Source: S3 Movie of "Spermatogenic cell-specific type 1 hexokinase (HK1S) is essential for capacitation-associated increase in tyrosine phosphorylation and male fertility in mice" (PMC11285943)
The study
HK1S is the sperm form of hexokinase 1, the enzyme that catalyses the first step of glycolysis. The authors made Hk1s knockout mice with CRISPR/Cas9 and examined their sperm and male fertility, using heterozygous (Hk1s+/−) males as controls in most assays.

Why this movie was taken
It is one of four movies of live sperm from Hk1s+/− or Hk1s−/− mice, filmed after 10 min (called non-capacitated) or 2 h (called capacitated) in TYH medium at 37°C and 5% CO2. This one shows Hk1s+/− control sperm from the cauda epididymis after 2 h. Single panel, grey-scale Hoffman modulation contrast, no fluorescent marker or colour code. Original magnification ×200. The methods call the recordings real-time videos, but no clock, frame interval or scale bar is given; about 226 of the 308 frames are distinct, so some repeat. Motility parameters were measured separately with a computer-assisted system (CASA).

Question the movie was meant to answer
How do sperm from Hk1s+/− control mice move after 2 h in TYH medium, for comparison with Hk1s−/− sperm?

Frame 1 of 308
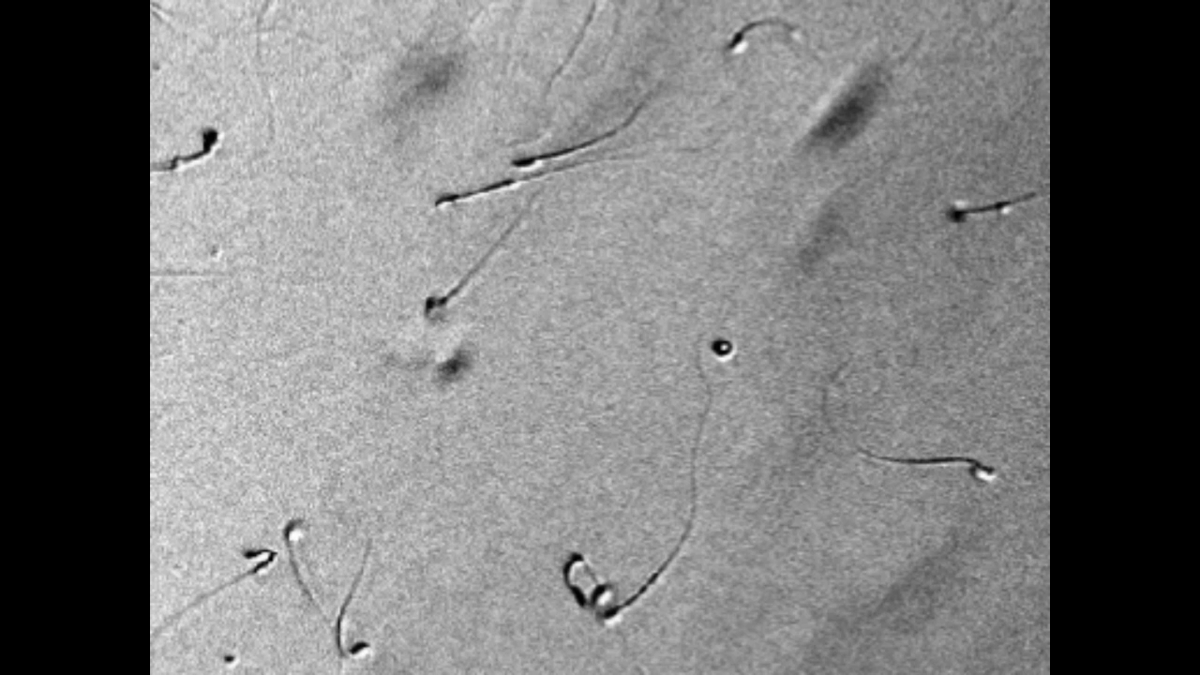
These are mouse sperm, each with a hooked head carrying condensed DNA and an acrosome, a midpiece wrapped in mitochondria, and a long principal piece. Axonemal dyneins burn ATP along the whole flagellum to slide microtubules and make bends. From other work, mouse sperm rely heavily on glycolysis, with many of its enzymes bound to the fibrous sheath of the principal piece, so ATP is made close to the distal motors. Hexokinase phosphorylates glucose to start this pathway. TYH supplies glucose, pyruvate, bicarbonate, calcium and albumin; over 1–2 h these normally promote capacitation, through cAMP/PKA signalling and CatSper calcium entry, and some cells hyperactivate, with deep, asymmetric bends. These heterozygous sperm set the control standard for sperm lacking HK1S.

After 2 h, the sperm lie dispersed and point in many directions, with blurred cells above or below the focal plane. Their flagella differ in shape: several are nearly straight, one near the upper edge arcs strongly, and one in the lower centre has a long tail ending in a tight loop at the head end, perhaps a folded midpiece or a second cell. Such bends could be moments of active beating or fixed deformities. One frame cannot show which cells are motile, capacitated or hyperactivated.

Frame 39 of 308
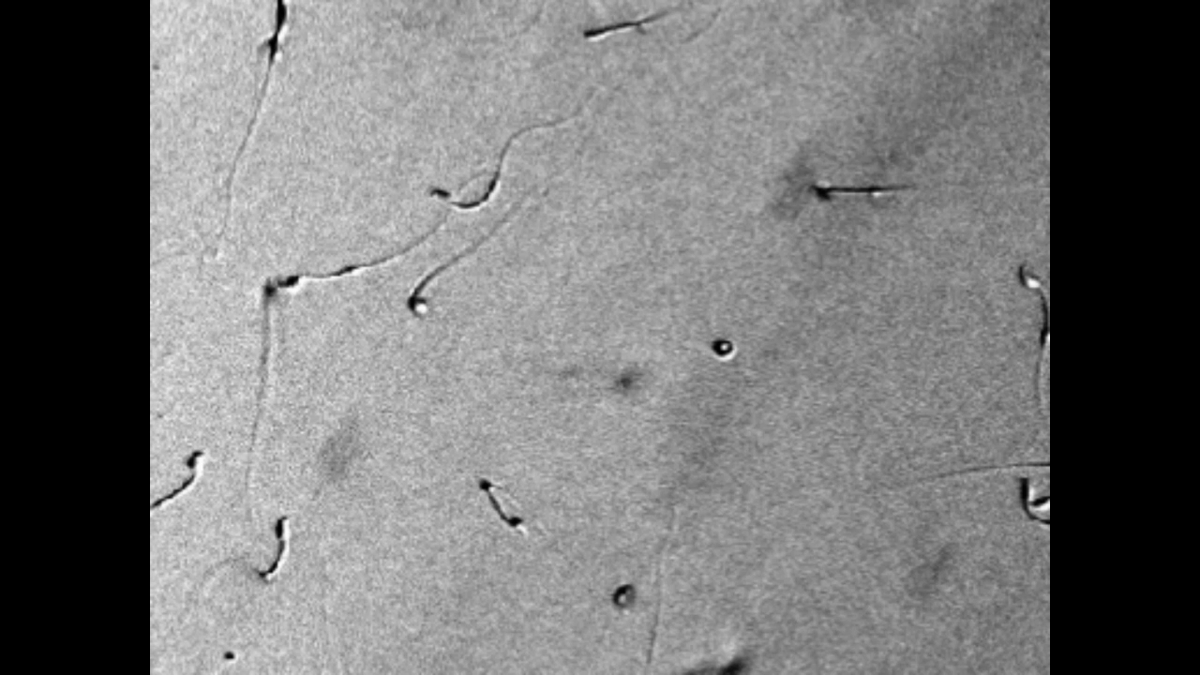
These control sperm are using ATP to swim after 2 h: their flagella bend and straighten repeatedly, and cells travel in different directions past a round particle that stays put, so fluid flow cannot explain it. The sperm on the upper right advances head-first, its head and midpiece curving to one side, then the other, then lying straight, as expected when dynein activity alternates across the axoneme. A bright bump travels with its midpiece, possibly a retained cytoplasmic droplet.

Of the three sperm side by side left of centre, two advance, one of them with a deep bend behind its head now. The third keeps bending but gains almost no ground, so it may be tethered by its head. Deep bends fit hyperactivation, but sparse views cannot establish a sustained pattern.

The earlier "loop" was an overlap: the long-tailed sperm swam away, leaving a separate sperm that looks folded and moves slowly, and a round body.

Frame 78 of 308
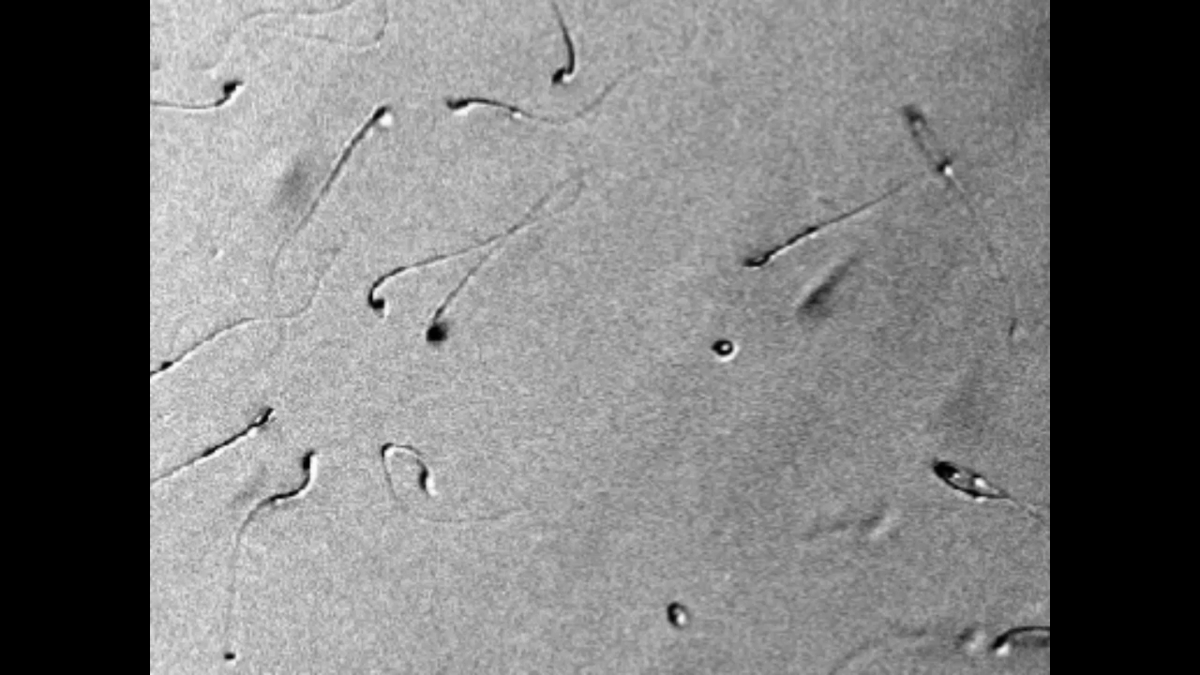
These control sperm keep turning ATP into propulsion: most visible cells gain ground while their flagella bend and recover again and again. One of the pair left of centre swims out toward the edge while another passes it in nearly the opposite direction, and they separate without sticking. Its former neighbour also advances, its anterior flagellum alternating between a deep hook and a nearly straight line. A sperm at lower left makes similar hooks. Such large bends suggest hyperactivated-like beating, though with no time scale I cannot judge beat frequency or rule out ordinary vigorous swimming.

The folded sperm is alive and motile. Its fold persists as it travels bend-first, looking alternately like an open loop and a single line, so the cell is probably rolling while its free principal piece drives it. The fold probably lies near the midpiece–principal piece junction.

The sperm I called possibly tethered still beats but shifts mostly sideways, so firm head attachment now looks less likely; weak anchoring or ineffective thrust remain possible.

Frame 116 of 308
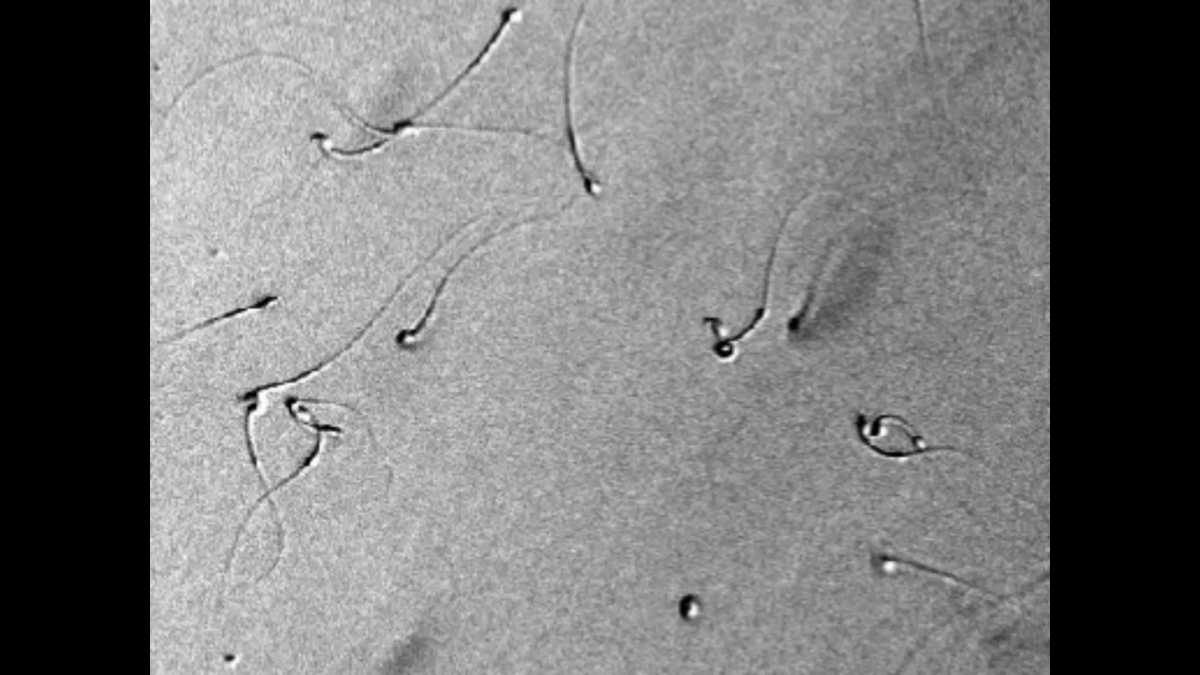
These control sperm are still powering vigorous beating, but how far each one travels depends on its waveform and shape. The sperm approaching the stationary particle repeatedly throws its head and midpiece into a deep bend, then straightens. In this stretch the sampled bends open toward the same side, as in the asymmetric beating of hyperactivation, and it gains ground slowly. Biased dynein activity, probably promoted by CatSper calcium entry, could produce this, though beats are missed between samples and calcium is not reported.

Of the pair left of centre, one swims forward to meet other sperm at lower left, while its neighbour keeps hooking and recovering almost in place, so beating alone does not guarantee progress. The meeting heads may simply be crossing; adhesion is not established.

The folded sperm, now at lower left, still travels bend-first with its head and midpiece doubled back. In other work on mouse sperm, hairpins at the midpiece–principal piece junction arise with osmotic swelling (PMC5095606); that is only a possible cause in this control cell. The looped shape at right is two sperm, not one folded cell: it has two heads in contact, a bump on each midpiece and two separate tails. The pair advances together while the loop between its midpieces opens and closes, so the cells are attached or entangled near the heads.

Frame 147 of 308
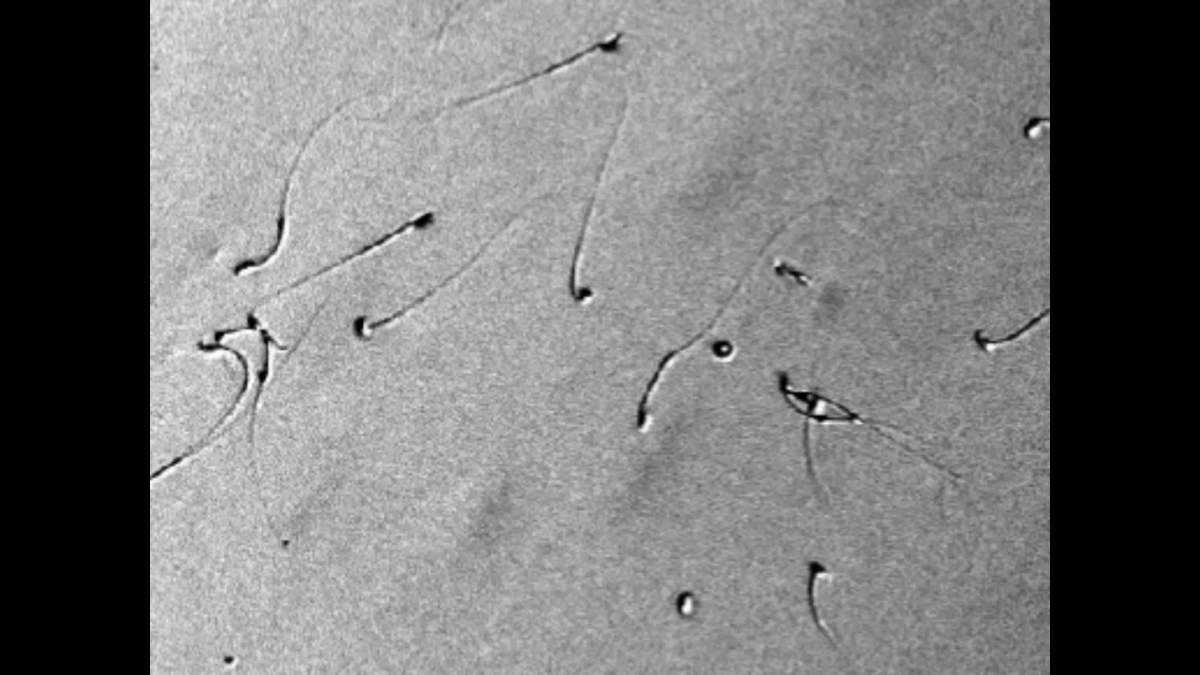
These control sperm are still swimming vigorously, and the six different images in this stretch catch each cell at changing phases of its beat. The sperm beside the stationary round body opens its deep hook and is straight or only shallowly bent in all of them as it swims past. Its dynein activity may have become more balanced across the axoneme, perhaps as flagellar calcium varied, but so few samples could also have missed its deep bends. They neither support nor exclude sustained hyperactivation in that cell, and calcium is not reported.

Two sperm crossing at upper left separate in nearly opposite directions, so their overlap was not lasting adhesion. The sperm at upper centre hooks first to one side, later to the other, while advancing, through alternating bends or cell rolling. The slow cell left of centre still hooks and recovers, but now gains a little ground, arguing against a rigid head anchor.

The joined pair at right moves toward the round body with its heads together and its two midpieces opening and closing; a third sperm swims up from below and its head now overlaps them. At lower left, crossings hide identities, so sticking remains unproven.

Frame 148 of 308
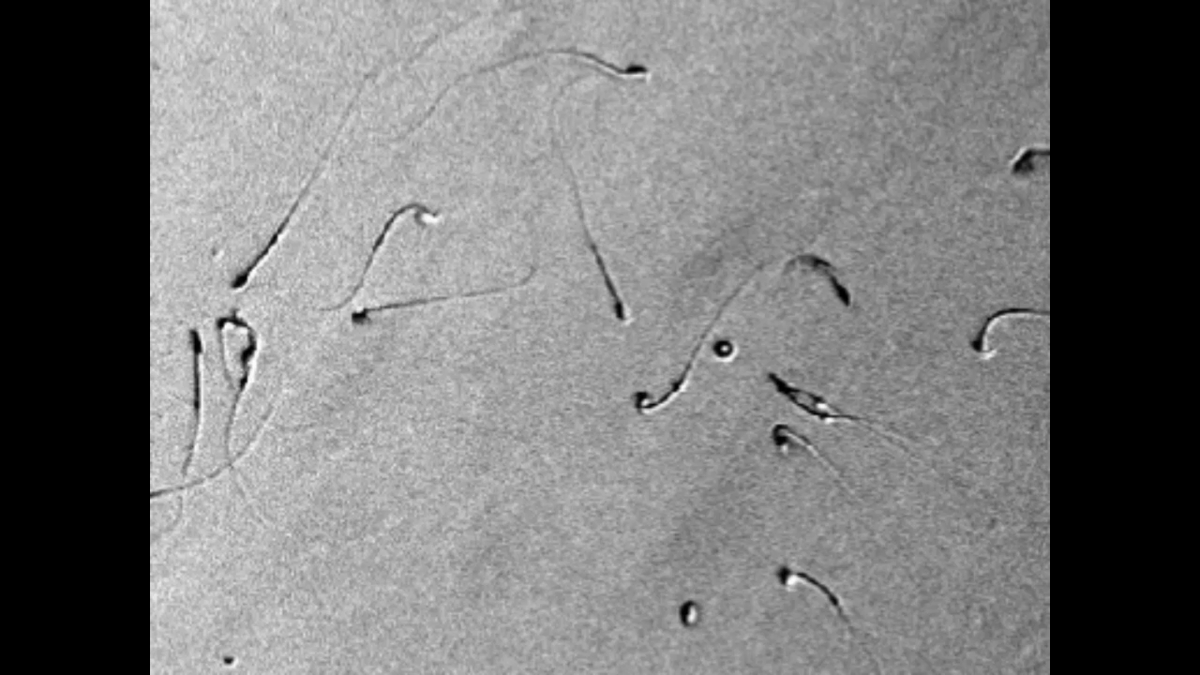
These control sperm reverse their flagellar bends from one recorded image to the next, while most heads gain little ground. At this scale viscosity leaves no coasting, so each dynein-driven beat, paid for in ATP, yields only a small advance. The upper-left sperm goes from curved to straight, its neighbour below goes from straight to a deep head-end hook, and the upper-centre sperm straightens as its head swings sideways. The sperm beside the round body reverses the curve of its anterior flagellum and hooks deeply again, so its shallower shapes just before were probably phases of a beat, not a lasting waveform change. The previous image had been held for several frames, so the reversals may have taken longer than a single frame step. With beats sampled this coarsely, the frames cannot settle hyperactivation.

The sperm that overlapped the joined pair at right now lies clear below it, and at lower left a straight sperm lies apart from the folded one. Both favour crossing over firm adhesion. The pair itself keeps its heads together, and the left-hand fold survives the beating.

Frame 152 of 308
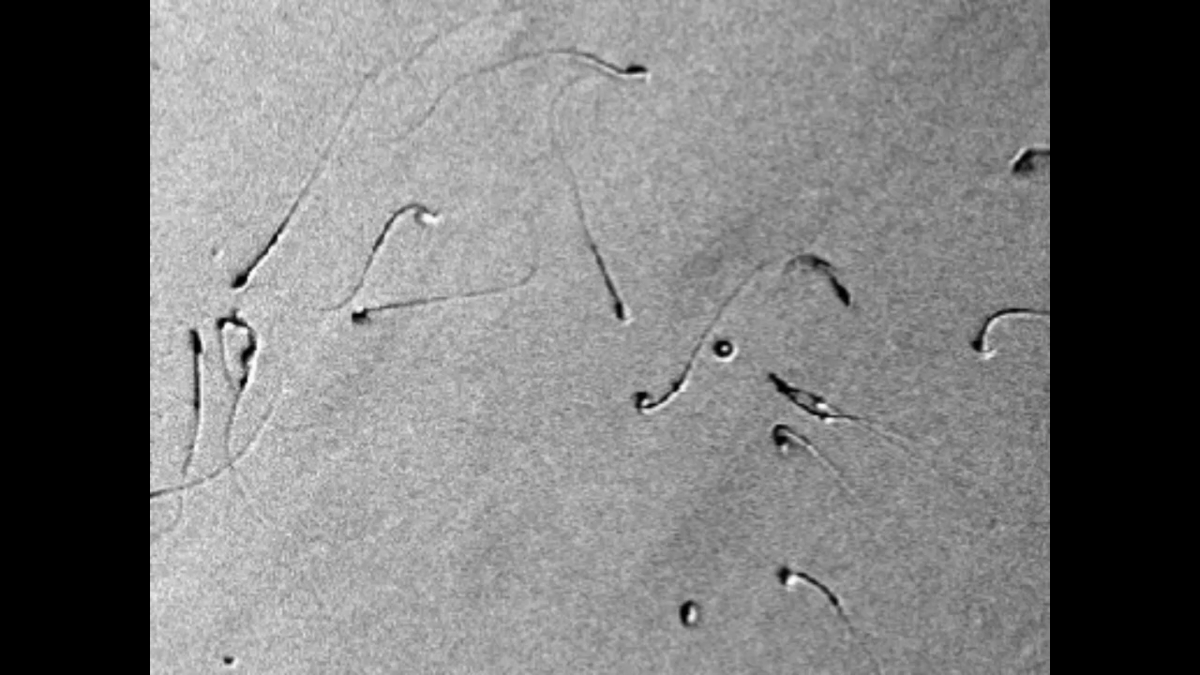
These control sperm show no resolvable movement over this interval. Every head, hook and fold keeps its position, and even the faint distal flagella hold the same curves. A biological arrest is very unlikely: separate cells caught at different phases of their beats would not all stop together, and ATP depletion or dynein inhibition would more likely slow them unevenly. The recording repeats images throughout: so far it contains only 31 different pictures, each held for about three to eight frames. This is therefore one moment held over several frames, not a pause in swimming, immotility or rigor.

Frame number is thus not a uniform clock. Changes between successive pictures still show active bending, but give no beat frequency or advance per beat, and this interval adds nothing about hyperactivation or HK1S-dependent energy supply.

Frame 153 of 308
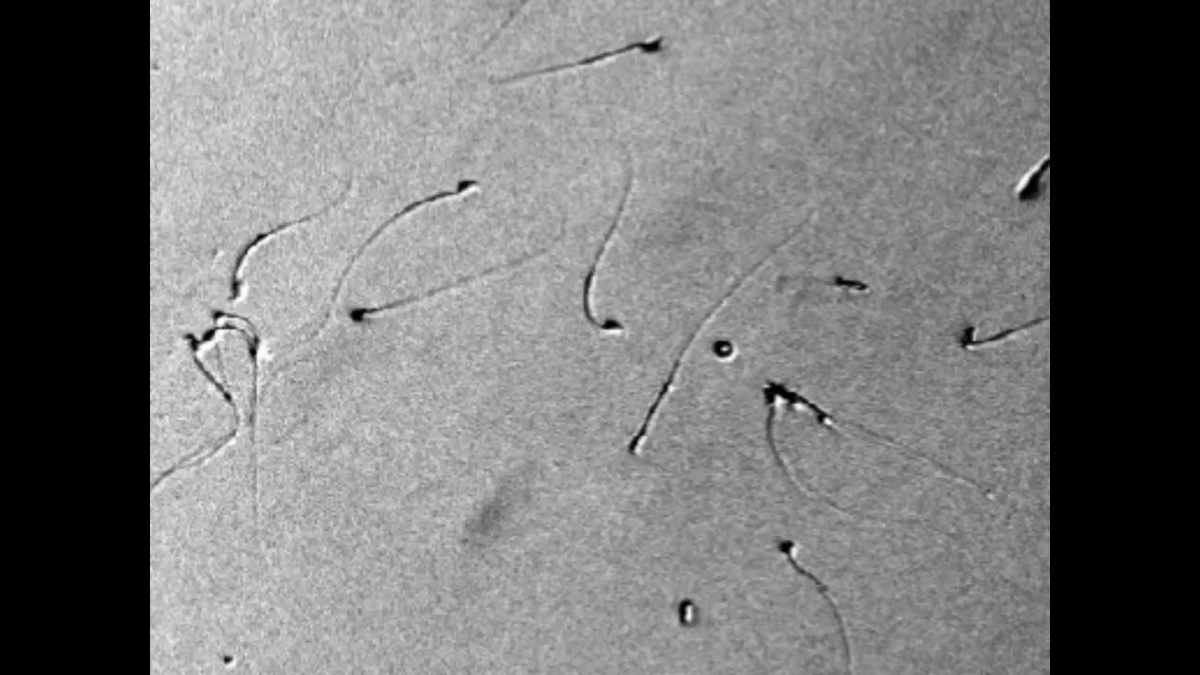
These control sperm are beating again, each in its own phase: some flagella straighten while others hook, as expected when each axoneme runs its own dynein-driven cycle. Every beating cell changes shape at once after the held images, which supports reading the stillness as a recording effect rather than arrest.

The sperm beside the round body opens its deep hook into a nearly straight midpiece. Its head swings far, but the bump farther back along its flagellum barely moves, so most of this displacement is bending, not forward travel. The upper-centre sperm also straightens, whereas the central one does the opposite, making a J-shaped hook behind its head.

One sperm left of centre keeps its head fixed and its anterior flagellum nearly straight while the tail pivots slightly. It may be weakly beating or held at the head.

A third sperm again overlaps the joined pair at right, and heads meet at lower left, so in both places renewed contact leaves crossing or brief adhesion possible.

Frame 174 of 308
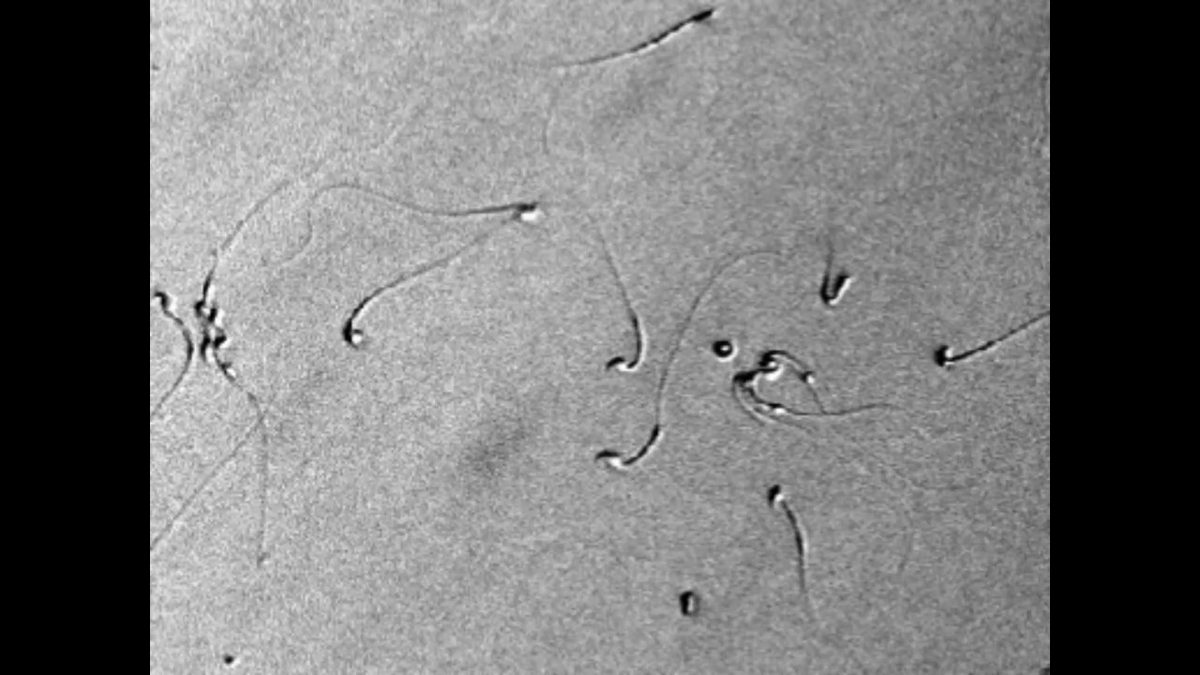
These control sperm carry their beats through to the opposite side and keep gaining ground. The central sperm's hook relaxes into a shallow arc, then re-forms facing the other way. Alternating dynein activity across the axoneme could do this, as could the cell rolling, so hooks on both sides do not establish the one-sided bias of hyperactivation. The sperm beside the round body hooks again, and this time its flagellar bump also shifts forward, so the beat produced some real travel. The upper-centre and lowest sperm also move head-first. The rest of the interval holds one repeated image, so speed cannot be judged.

The sperm left of centre curls its head end while barely travelling; my suggestion of weak beating now looks less likely, though partial anchoring remains possible.

At lower left, a third sperm swims into the group and one head moves clear, favouring brief contact there. At right, the joined pair advances toward the round body with its heads together and its midpieces spread into a loop, while the third sperm curves closely past it.

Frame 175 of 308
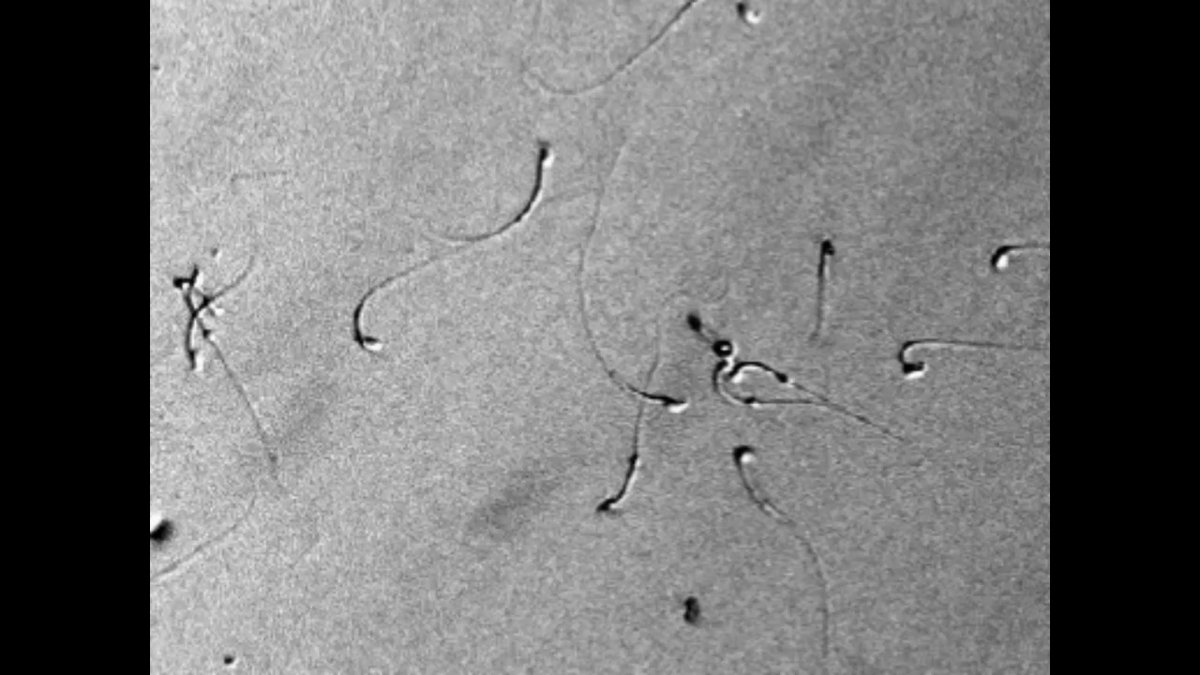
These control sperm turn their next bends into clear forward travel, with more motion than the usual step between images, probably because real time was skipped while the last image was held unusually long. The central sperm opens its hook and swings its head to the other side while its whole midpiece moves well ahead. The sperm beside the round body straightens, and its bump advances too, so dynein work here produces net thrust. The lowest sperm also gains ground. The slow cell left of centre keeps a similar curve with its head almost in place, while its trailing flagellum shifts: it still beats, but inefficiently or partly anchored.

At right, the joined pair reaches the unmoved round body: its heads still meet, its two midpieces form a loop, and each carries a bump. Contact that has lasted through so much travel and bending is unlikely to be a chance crossing. Head attachment in twos or threes is known in mouse sperm from other work (PMC4354980), though entanglement would look similar here. The third sperm's head now lies just beyond the body. The left-edge group stays clustered, which weakens my view of brief contact, though crossing flagella still hide which heads touch.

